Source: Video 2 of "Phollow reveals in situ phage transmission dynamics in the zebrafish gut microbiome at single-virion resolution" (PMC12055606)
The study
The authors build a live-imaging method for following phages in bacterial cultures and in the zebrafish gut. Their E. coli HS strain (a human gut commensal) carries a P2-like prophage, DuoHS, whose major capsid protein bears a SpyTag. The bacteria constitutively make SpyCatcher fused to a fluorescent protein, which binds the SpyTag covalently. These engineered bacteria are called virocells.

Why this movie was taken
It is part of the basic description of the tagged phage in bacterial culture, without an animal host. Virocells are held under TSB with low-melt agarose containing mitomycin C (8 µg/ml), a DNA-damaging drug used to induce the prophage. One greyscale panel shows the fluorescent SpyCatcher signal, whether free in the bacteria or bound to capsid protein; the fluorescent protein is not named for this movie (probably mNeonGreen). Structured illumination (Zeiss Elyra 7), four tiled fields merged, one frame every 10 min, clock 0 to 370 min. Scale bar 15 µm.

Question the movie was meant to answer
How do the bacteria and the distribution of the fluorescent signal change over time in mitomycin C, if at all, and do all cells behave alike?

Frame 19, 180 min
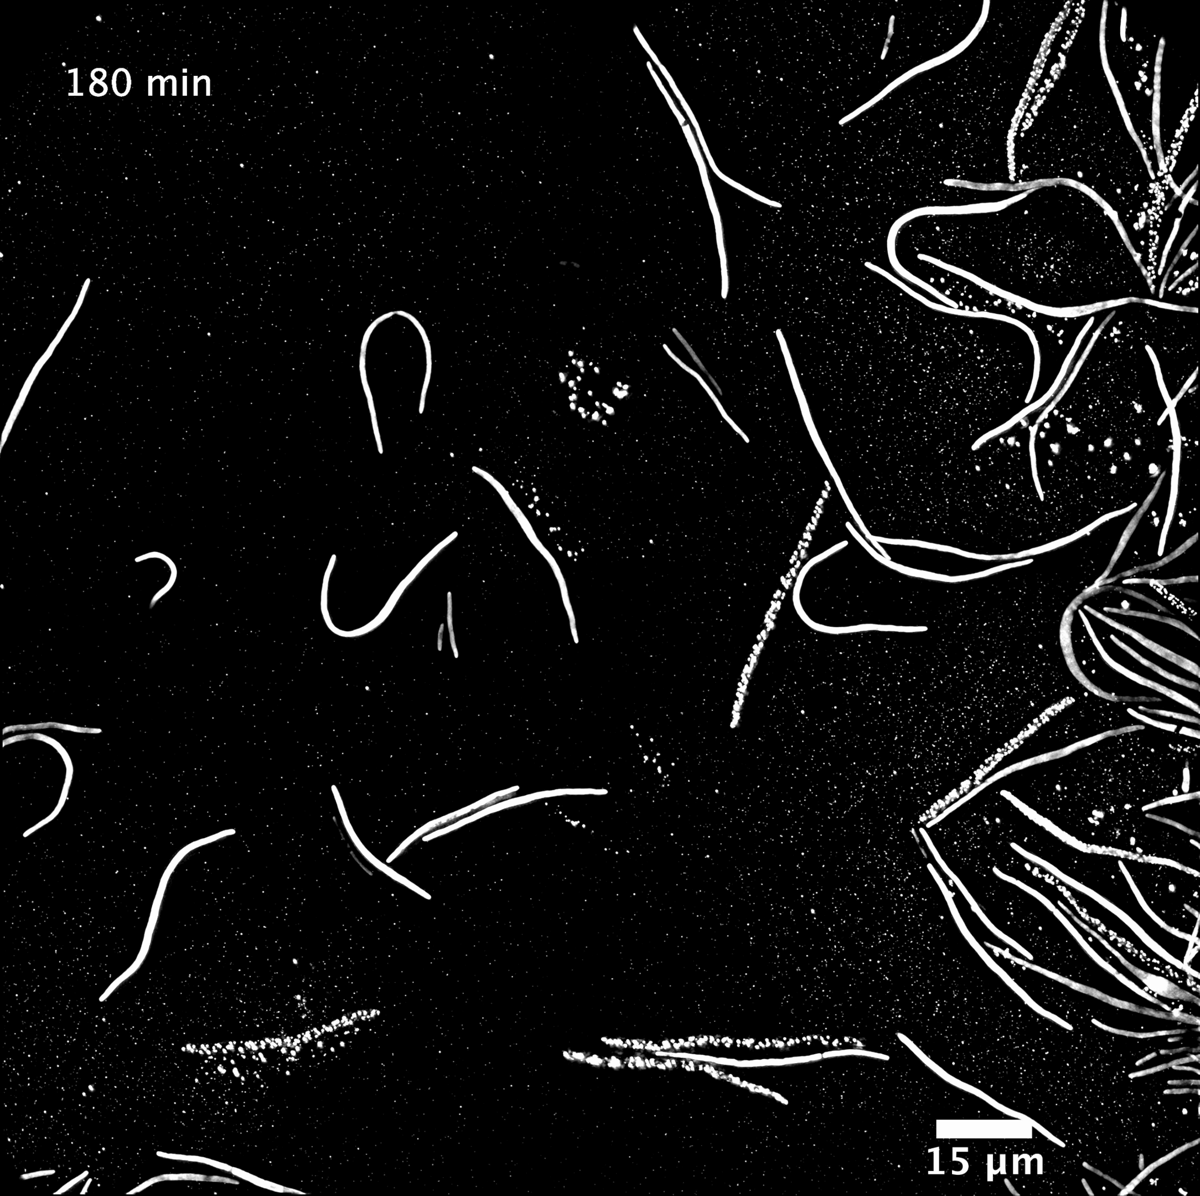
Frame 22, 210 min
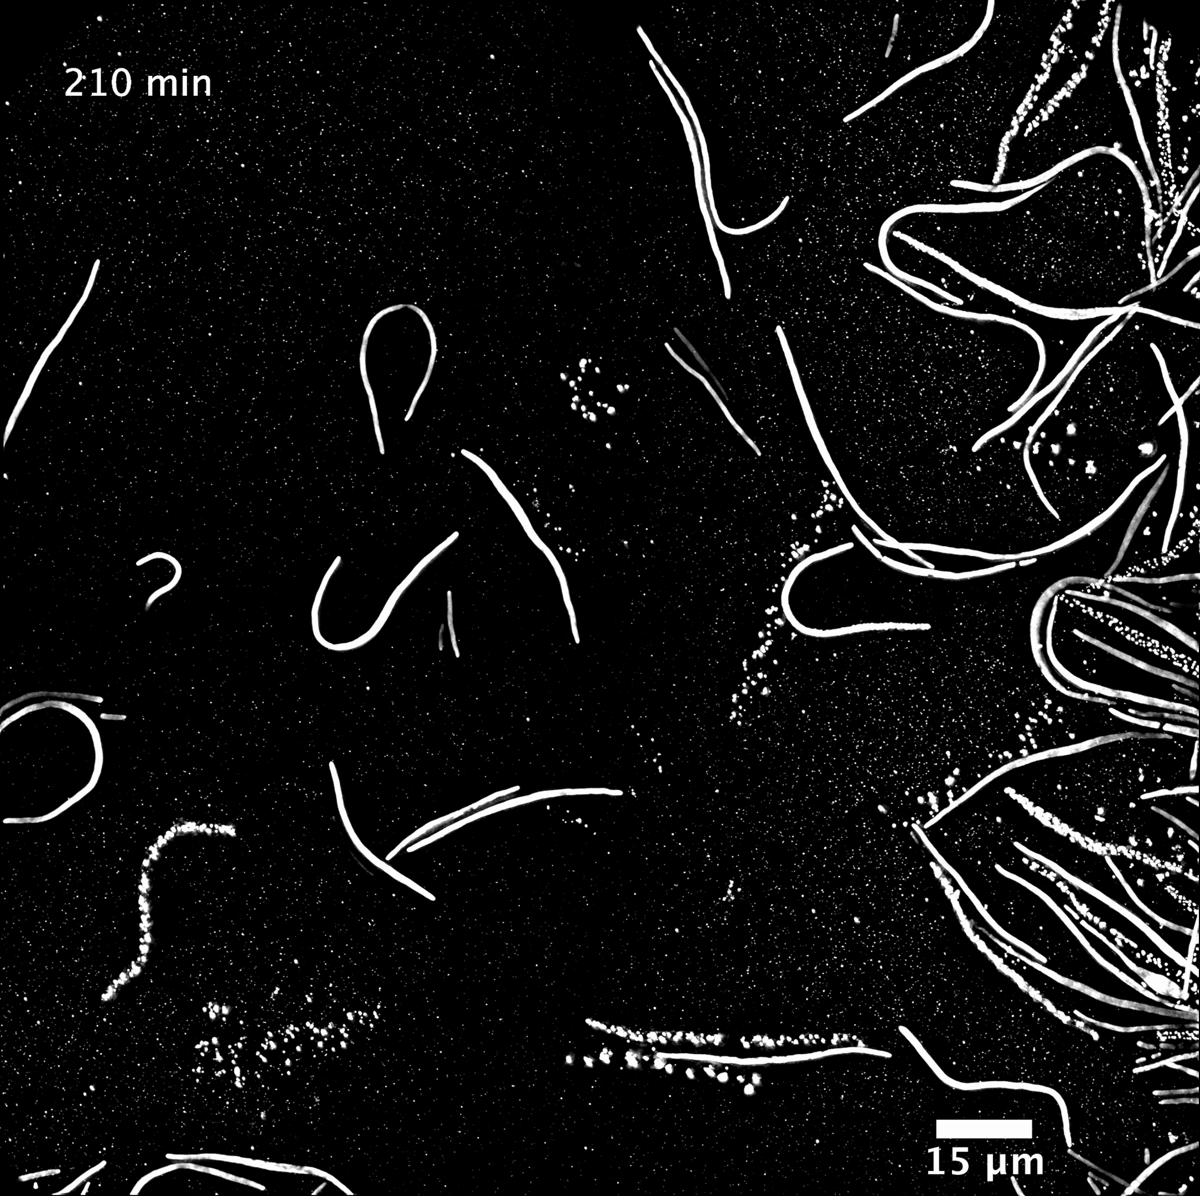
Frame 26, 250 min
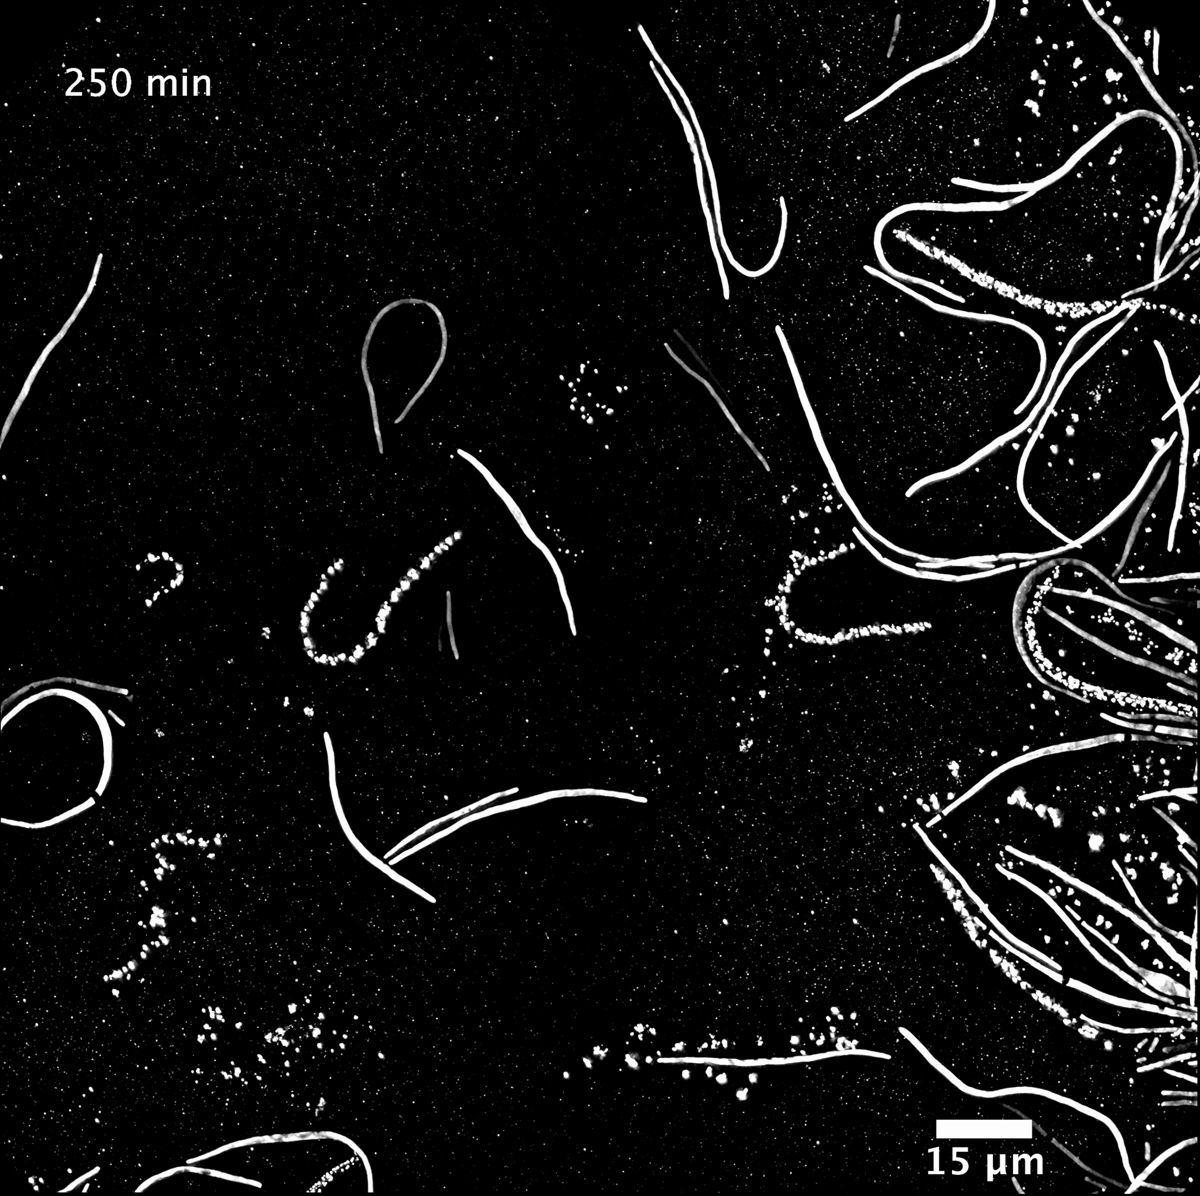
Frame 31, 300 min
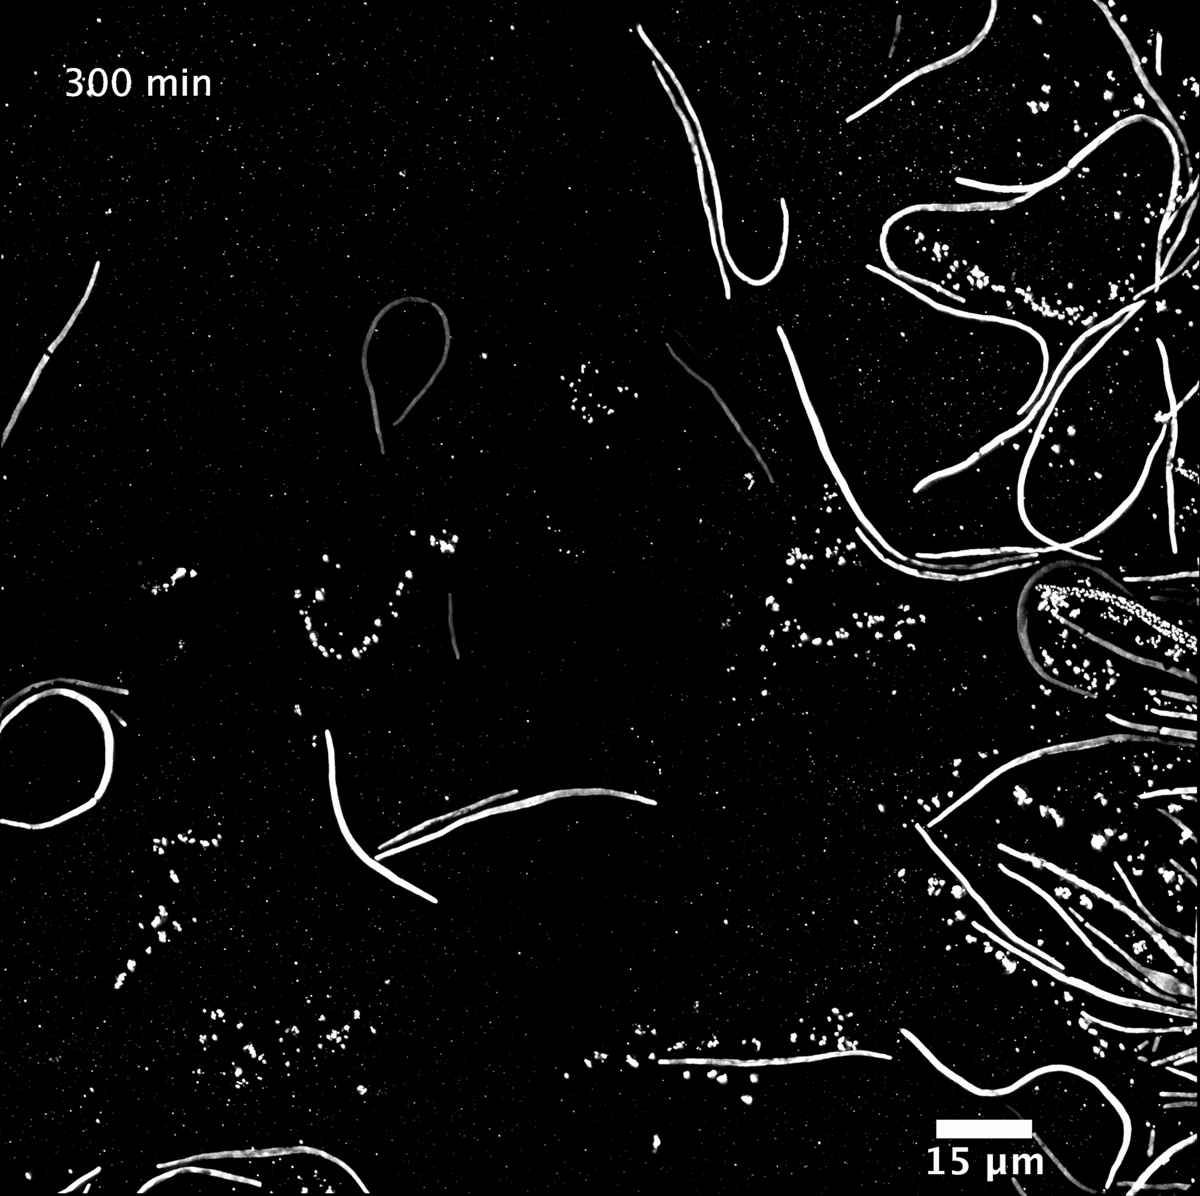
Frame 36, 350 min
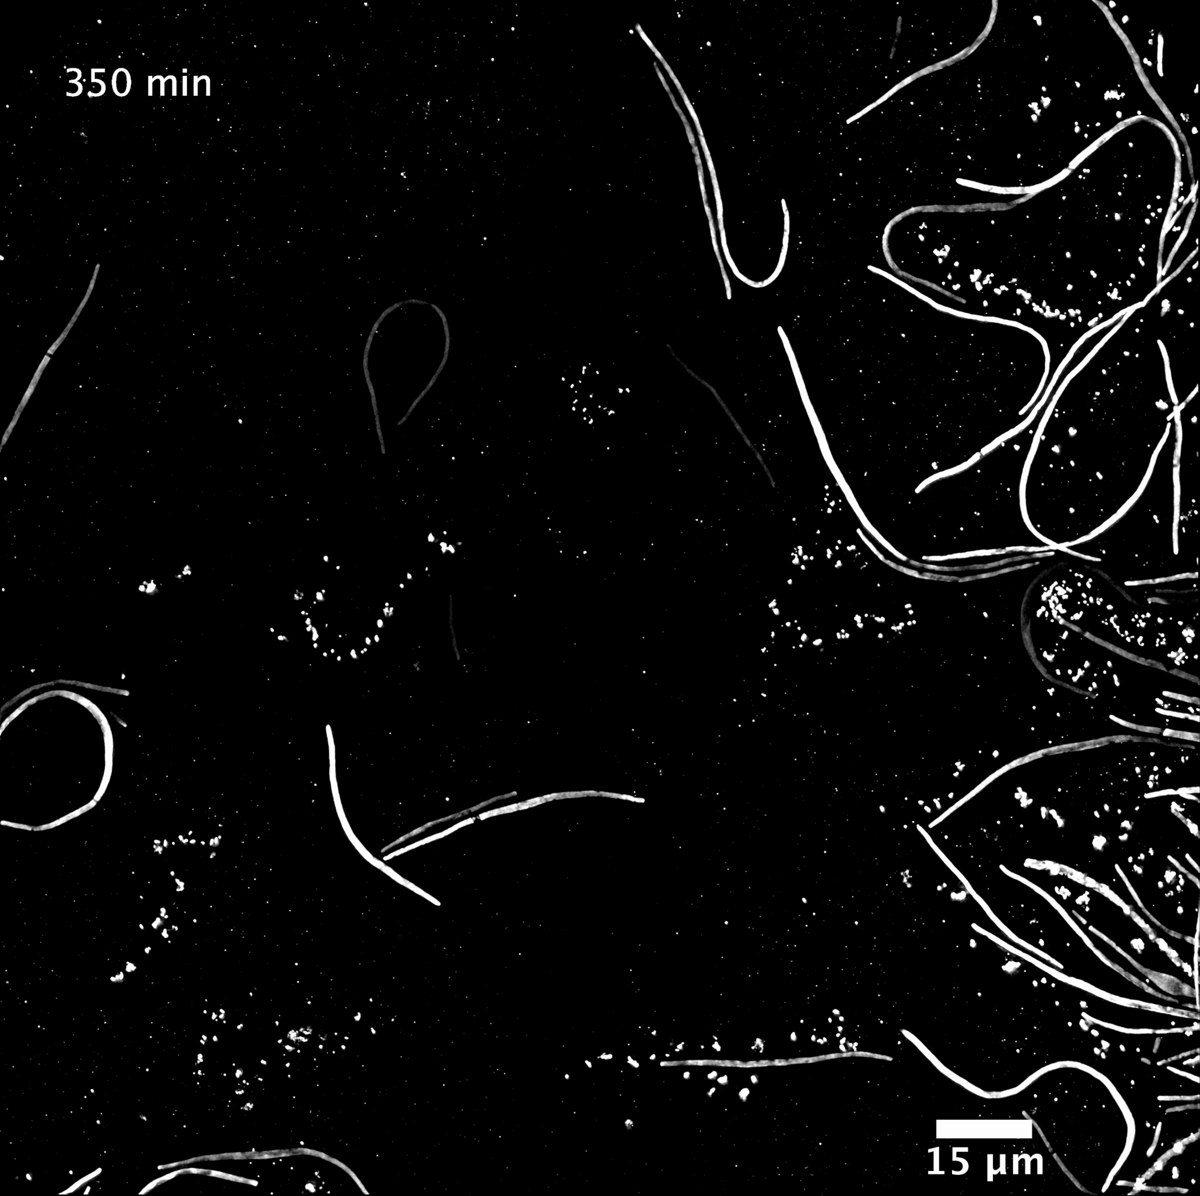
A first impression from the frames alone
A bright filament loses all its SpyCatcher in one interval without a granular stage. Seen: the filament stays bright and almost smooth through 280 min, apart from a mottled stretch near one end, and is absent at 290 min. No rod-shaped array and no new cloud of coarse clumps replaces it, while older clumps nearby stay sharp. Every other long filament I could follow to its end became granular first. Inference: the envelope failed and unbound SpyCatcher escaped. Possible causes are lysis before enough capsid was made, damage-related wall failure, attack from outside, or another lysis system. This would be a second death route that a capsid tag alone would miss.

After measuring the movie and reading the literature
A smooth bacterial filament vanishes without visible phage clumps
In a drug-treated culture where many bacteria turn speckled with phage before bursting, one of nine smooth filaments followed lost all its glow within ten minutes, with no speckled phage stage seen at that frame rate; whether it burst is not proven.

What could not be tested comes first. There is no dye for membrane rupture, no raw z-data, no frame faster than 10 min and no mutant in this chamber. So the disappearance is shown; death by rupture, and its cause, are not.

In this movie many E. coli filaments lengthen under mitomycin C, their fluorescent SpyCatcher gathers into granular arrays, and the clumps scatter. One filament beside the first central array does not follow that course at the frame rate used. Its mean signal is 190 at 280 min and 0.4 at 290 min along its whole length, with no trace at high gain. No new clumps appear; 11 of 15 bright puncta nearby stay in place and four are lost. The field moves by about a pixel. Counting peaks the same way detects the twin filament turning granular and dispersing.

Among nine smooth objects tracked from 210 min, this is the only sudden loss. Two faded below detection over more than 100 min and the rest remained at least partly visible. A second, dimmer filament in the crowded right side also vanishes in one interval without a granular stage, so the first reader's claim of uniqueness is too strong.

The target was not unchanged beforehand. It grew until 230 min, then dimmed in a spreading patch and shortened by about 6%. I would not read the shortening as a sign of coming death: another filament shortened as much and survived.

Rupture with little visible capsid is the best guess, at about 60%. Cells without tagged phage stay smooth, so soluble label need not leave clumps. The chief rival, about 20%, is lift out of the imaged layer: the agarose was soft and the optics shallow. Loss of the full 36 µm with no return argues against it without excluding it. A brief unseen stage is also possible, about 14%: elsewhere a lumpy filament became a round body and then small remnants within two frames.

Fig. 2l seems to show this very pair, but stops at 2:20 h with the target intact. I found no report of its later loss in the passages read. Cured and tum-mutant cultures show no lysis drop, so lysis without DuoHS is not common in bulk; a single event is not addressed.

Burst without need of particles is already known: a Pseudomonas pyocin endolysin does this after mitomycin or strong light without the structural genes. This is at most a new instance of that kind, from one clear cell. 'A second death route' is a hypothesis.

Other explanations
1. Lift out of the imaged depth: about 20%. For: 0.2% agarose (8), TIRF-type SIM and thin z-stacks (14); patchy dimming could be parts leaving the plane; 4 of 15 nearby bright puncta also went (34). Against: 36 µm gone at once with no end left; no return in frames 30-38 (11); no large new object in frame 30, the biggest being 161 px area (34).
2. Ordinary DuoHS lysis with an unseen granular or round stage under 10 min: about 14%. For: the round-body event at frames 36-38 (40). Against: no remnants here (2, 11, 34); granular arrays elsewhere lasted several frames (1, 6, 12).
3. Untagged or poorly tagged DuoHS: about 2%. Untagged replicating phage gives smooth cells (42), but nothing shows tag loss here.
4. Bleaching or display floor: about 2%. Other smooth filaments fade below detection without granules, but over more than 100 min (154 to 15, 136 to 9; 40), not 190 to 0.4 in one interval (11).
5. Tile or focus fault: about 1%. Neighbours stay sharp and the loss lasts nine frames (2, 11, 34); the seam test was inconclusive (11).
6. Outside attack: about 1%. No evidence either way.

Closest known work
Nearest opened: PMC4834629 (33, 36). P. aeruginosa explosive lysis releases cytosolic fluorescent protein and DNA after mitomycin C or strong light; it needs the pyocin endolysin but not pyocin structural genes. Same: stress-induced loss of cytosolic label without need of particle assembly. Differs: species, tens of events, round-cell stage, genetic proof. Left as new here: a single E. coli HS virocell filament losing its label without visible capsid clumps.
PMC4353708 (opened in part; 35): E. coli colicin E2 operon with lysis gene in mitomycin C. Same: SOS-driven lysis unrelated to virions. Differs: plasmid colicin, not shown in HS here.
PMC9927085 (abstract only; 17): variation in lambda burst size per cell, lysis-deficient prophages.
PMC8289217 (abstract only; 19): explosive lysis in phage-infected E. coli.
PMC12055606 (source, passages and figures opened): see above.

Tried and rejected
Rejected: drift or focus of the whole field (34), bleaching (11, 40), a faint ghost (2, 11), a large displaced object in frame 30 (34). Withdrawn: shortening as specific to the target, because at least one surviving filament shortens as much (40). Rejected as a further case: the automatic hit at frames 15-16, a moving filament (29, 37). Also not a smooth case: x 1077 y 869, which is lumpy before it rounds up (40). Inconclusive: tile-seam test (11); length of the second candidate before frame 26, which merges with neighbours (29). Automatic tracks break where filaments touch or are cut (40).

